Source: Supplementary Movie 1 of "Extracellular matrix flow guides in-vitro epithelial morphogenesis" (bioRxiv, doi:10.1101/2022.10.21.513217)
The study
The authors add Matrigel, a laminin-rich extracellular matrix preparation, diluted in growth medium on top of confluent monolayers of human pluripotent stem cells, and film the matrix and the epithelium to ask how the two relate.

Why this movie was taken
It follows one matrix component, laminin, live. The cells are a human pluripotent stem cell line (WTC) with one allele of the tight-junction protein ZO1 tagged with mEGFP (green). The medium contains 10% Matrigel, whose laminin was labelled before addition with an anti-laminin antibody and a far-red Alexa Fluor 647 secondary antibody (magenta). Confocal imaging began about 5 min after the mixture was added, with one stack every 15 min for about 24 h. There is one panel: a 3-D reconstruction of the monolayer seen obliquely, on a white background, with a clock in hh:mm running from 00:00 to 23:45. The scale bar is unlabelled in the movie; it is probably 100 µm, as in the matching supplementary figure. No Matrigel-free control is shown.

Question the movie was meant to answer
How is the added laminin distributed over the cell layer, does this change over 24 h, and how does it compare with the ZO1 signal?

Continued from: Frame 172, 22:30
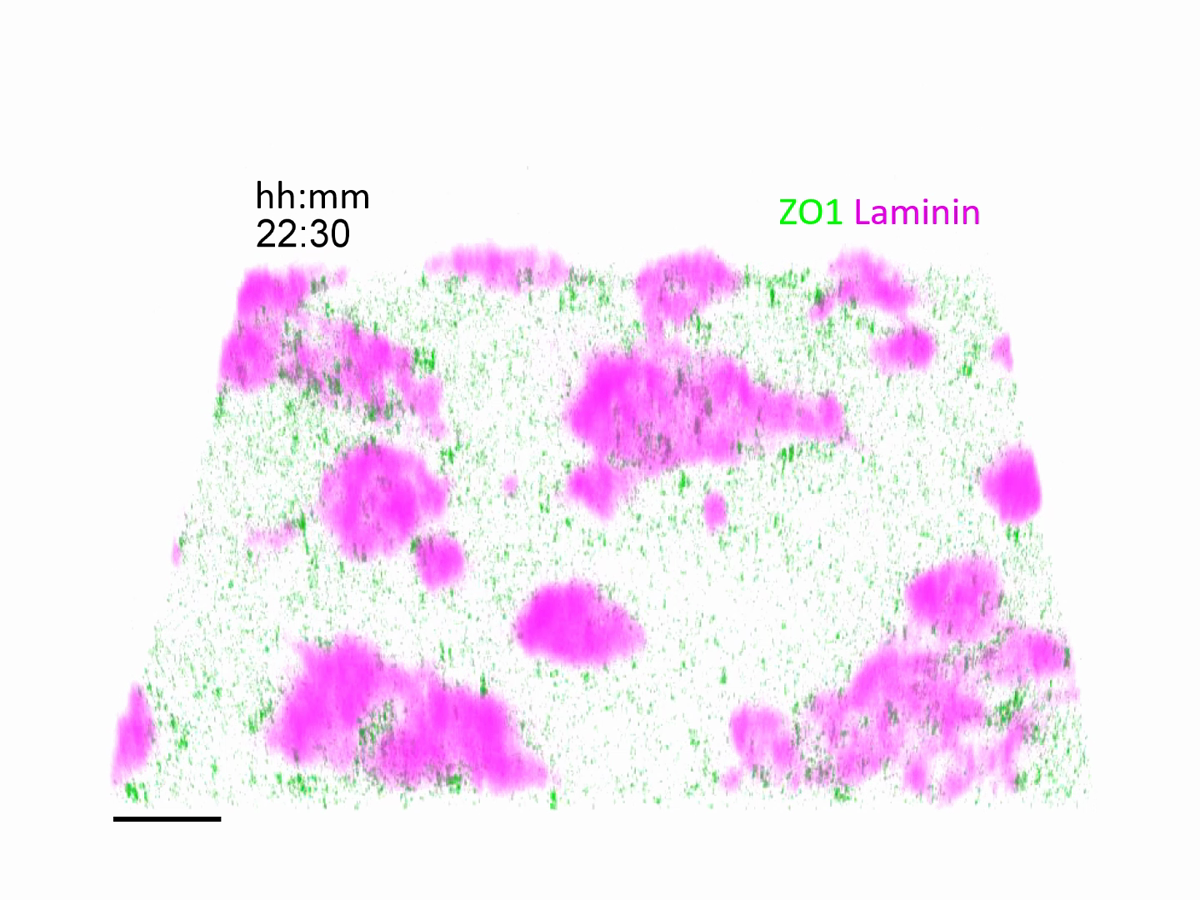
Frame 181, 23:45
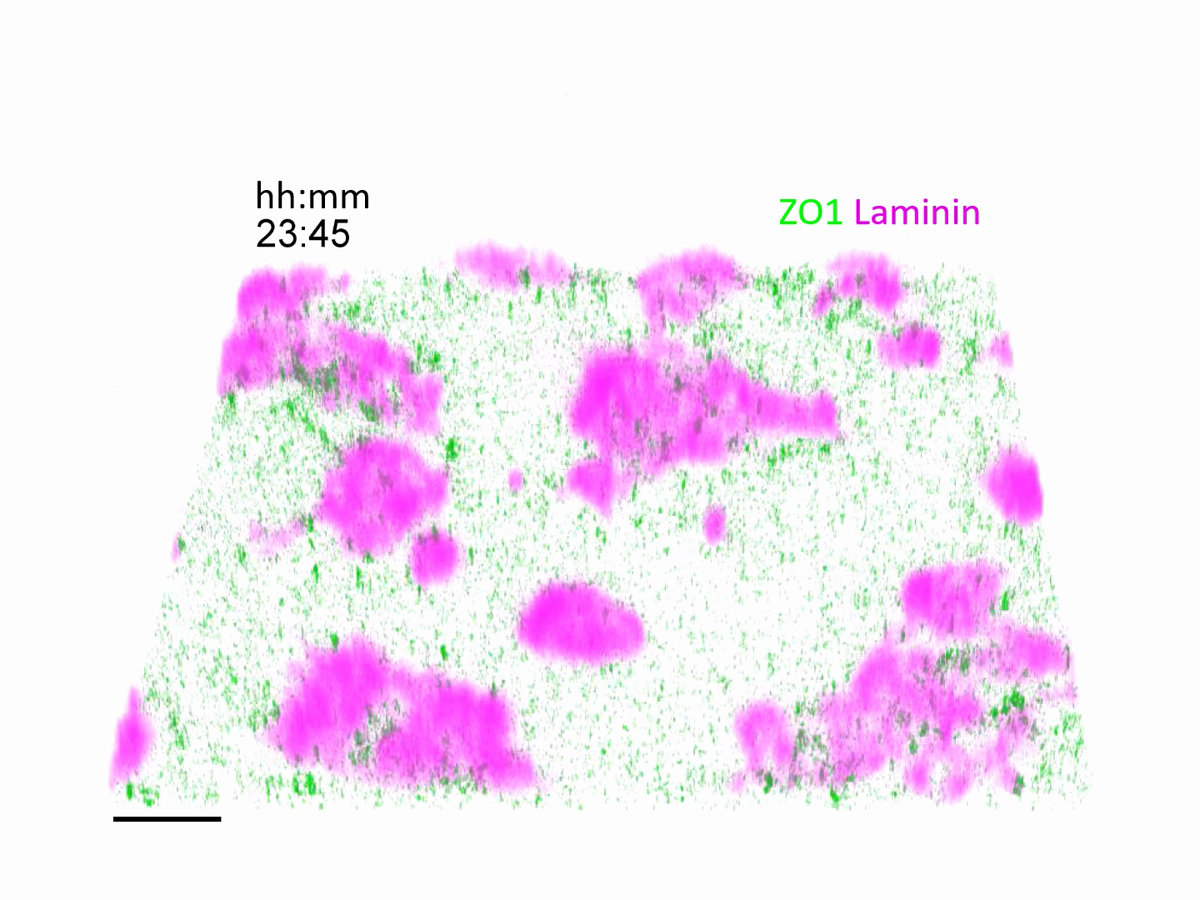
Laminin ends the day as separate, mostly stable deposits, covering about a quarter of the sheet, with only slow reshaping in this last interval. The small focus slides further beneath the round left deposit, staying in contact, and the beaded end of the central mass smooths into a bar. Both fit continued pulling or network cohesion. The late left patch persists without clear growth, so capture from the medium is now slight at most.

ZO1 brightens at 23:00, dims at 23:30 and brightens again at 23:45 over the whole sheet, including laminin-free ground, so stronger signal in the far left and within the perforated near-right mass is not evidence of new junction crowding there. The compact spot beside the round deposit is a local feature that has simply persisted. The older far-left focus now stands out less from its surroundings, as if crowding there were relaxing or laminin were covering it.

Overall, the added laminin consolidates into patches rather than coating the epithelium, and ZO1 enrichment is local but often lasts for hours. Without a cell-free or Matrigel-free control in this movie, or labelled receptors, it cannot show whether cells drive this patterning, or whether laminin alters junctions.

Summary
The pluripotent stem cells form an epithelium whose ZO1 marks tight junctions, and laminin added over the sheet condenses into patches instead of coating it. At 00:00 only a few elongated aggregates and faint patches are visible. From about 00:45 foci brighten and enlarge at fixed sites, probably by local capture and self-assembly from the medium. Laminin covers about 3% of the sheet at 03:00, 10% at 06:15 and 20% at 12:15, then levels off at a little over a fifth from about 13:45. Meanwhile deposits fuse: two central masses converge and become one by 08:15, and bridges link several large deposits by 12:15. Masses beside the near edge draw together, mainly from 13:30 to 15:00, while another near-edge mass stays perforated. After about 18:45 change is slow; at 22:30 nearly all large deposits brighten in one step, probably an imaging effect. Cell traction through matrix receptors, cohesion of the laminin network, or both could drive consolidation. In a companion recording of the same study, tracer particles in Matrigel build a mound over cells but stay dispersed without cells, which favours a cell contribution, although the tracer is not laminin. ZO1 stays widespread and fragmentary, with a few long-lived local enrichments near deposits.

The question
The movie answers the question partly. It clearly shows that laminin is patchy and that its pattern changes: sparse at 00:00, discrete deposits at 06:15, linked masses at 12:15, and larger, mostly stable patches at 23:45 that cover about a quarter of the sheet, never a continuous detectable layer. ZO1 instead spans the sheet. It is enriched near some laminin: in the far left from about 01:15, with a compact focus there for most of the day, and in the near-edge gap from about 08:30. Isolated central deposits lack it, and the first laminin foci form in both ZO1-rich and ZO1-poor places. ZO1 brightness also rises and falls over the whole sheet, about every two hours after 14:00, so brief local changes must be read against that background. Dense laminin hides ZO1 in this rendering. Closed junction outlines and depth relations are not resolved, and without controls in this movie it cannot show whether either component patterns the other.

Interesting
1. Some deposits bridge before they approach, and the two central masses converge from opposite directions (06:15–08:15). Matrix links may transmit force. I am fairly sure of the convergence but not of its source. Inhibiting myosin or blocking integrins, cutting bridges with a laser, and imaging directly labelled laminin on cell-free substrates would separate cell traction, gel cohesion and antibody cross-linking.

2. At two sites ZO1 concentrates before laminin arrives: between the near-right mass and the right edge (from about 09:30, laminin from 10:30) and in the near-edge gap (from 08:30, bridged by 12:15). Cells there may constrict or crowd first and then gather matrix. In a companion top view, tracer collects in a ring around an empty centre, and the laminin around the ZO1-rich near-edge gap may be a partial version. Confidence is fair for the order at these sites, low for a general rule and for the cause, since folding would look similar. Orthogonal sections with membrane and myosin markers, plus a Matrigel-free control, would test it.

3. Some deposits become compact, while the near-right mass stays perforated and ZO1-flecked to 23:45. Cells may be penetrating, spreading or partly covering that matrix. Confidence is low because projection mixes depths. High-resolution stacks with apical and integrin markers would show whether laminin lies above, between or below cells.

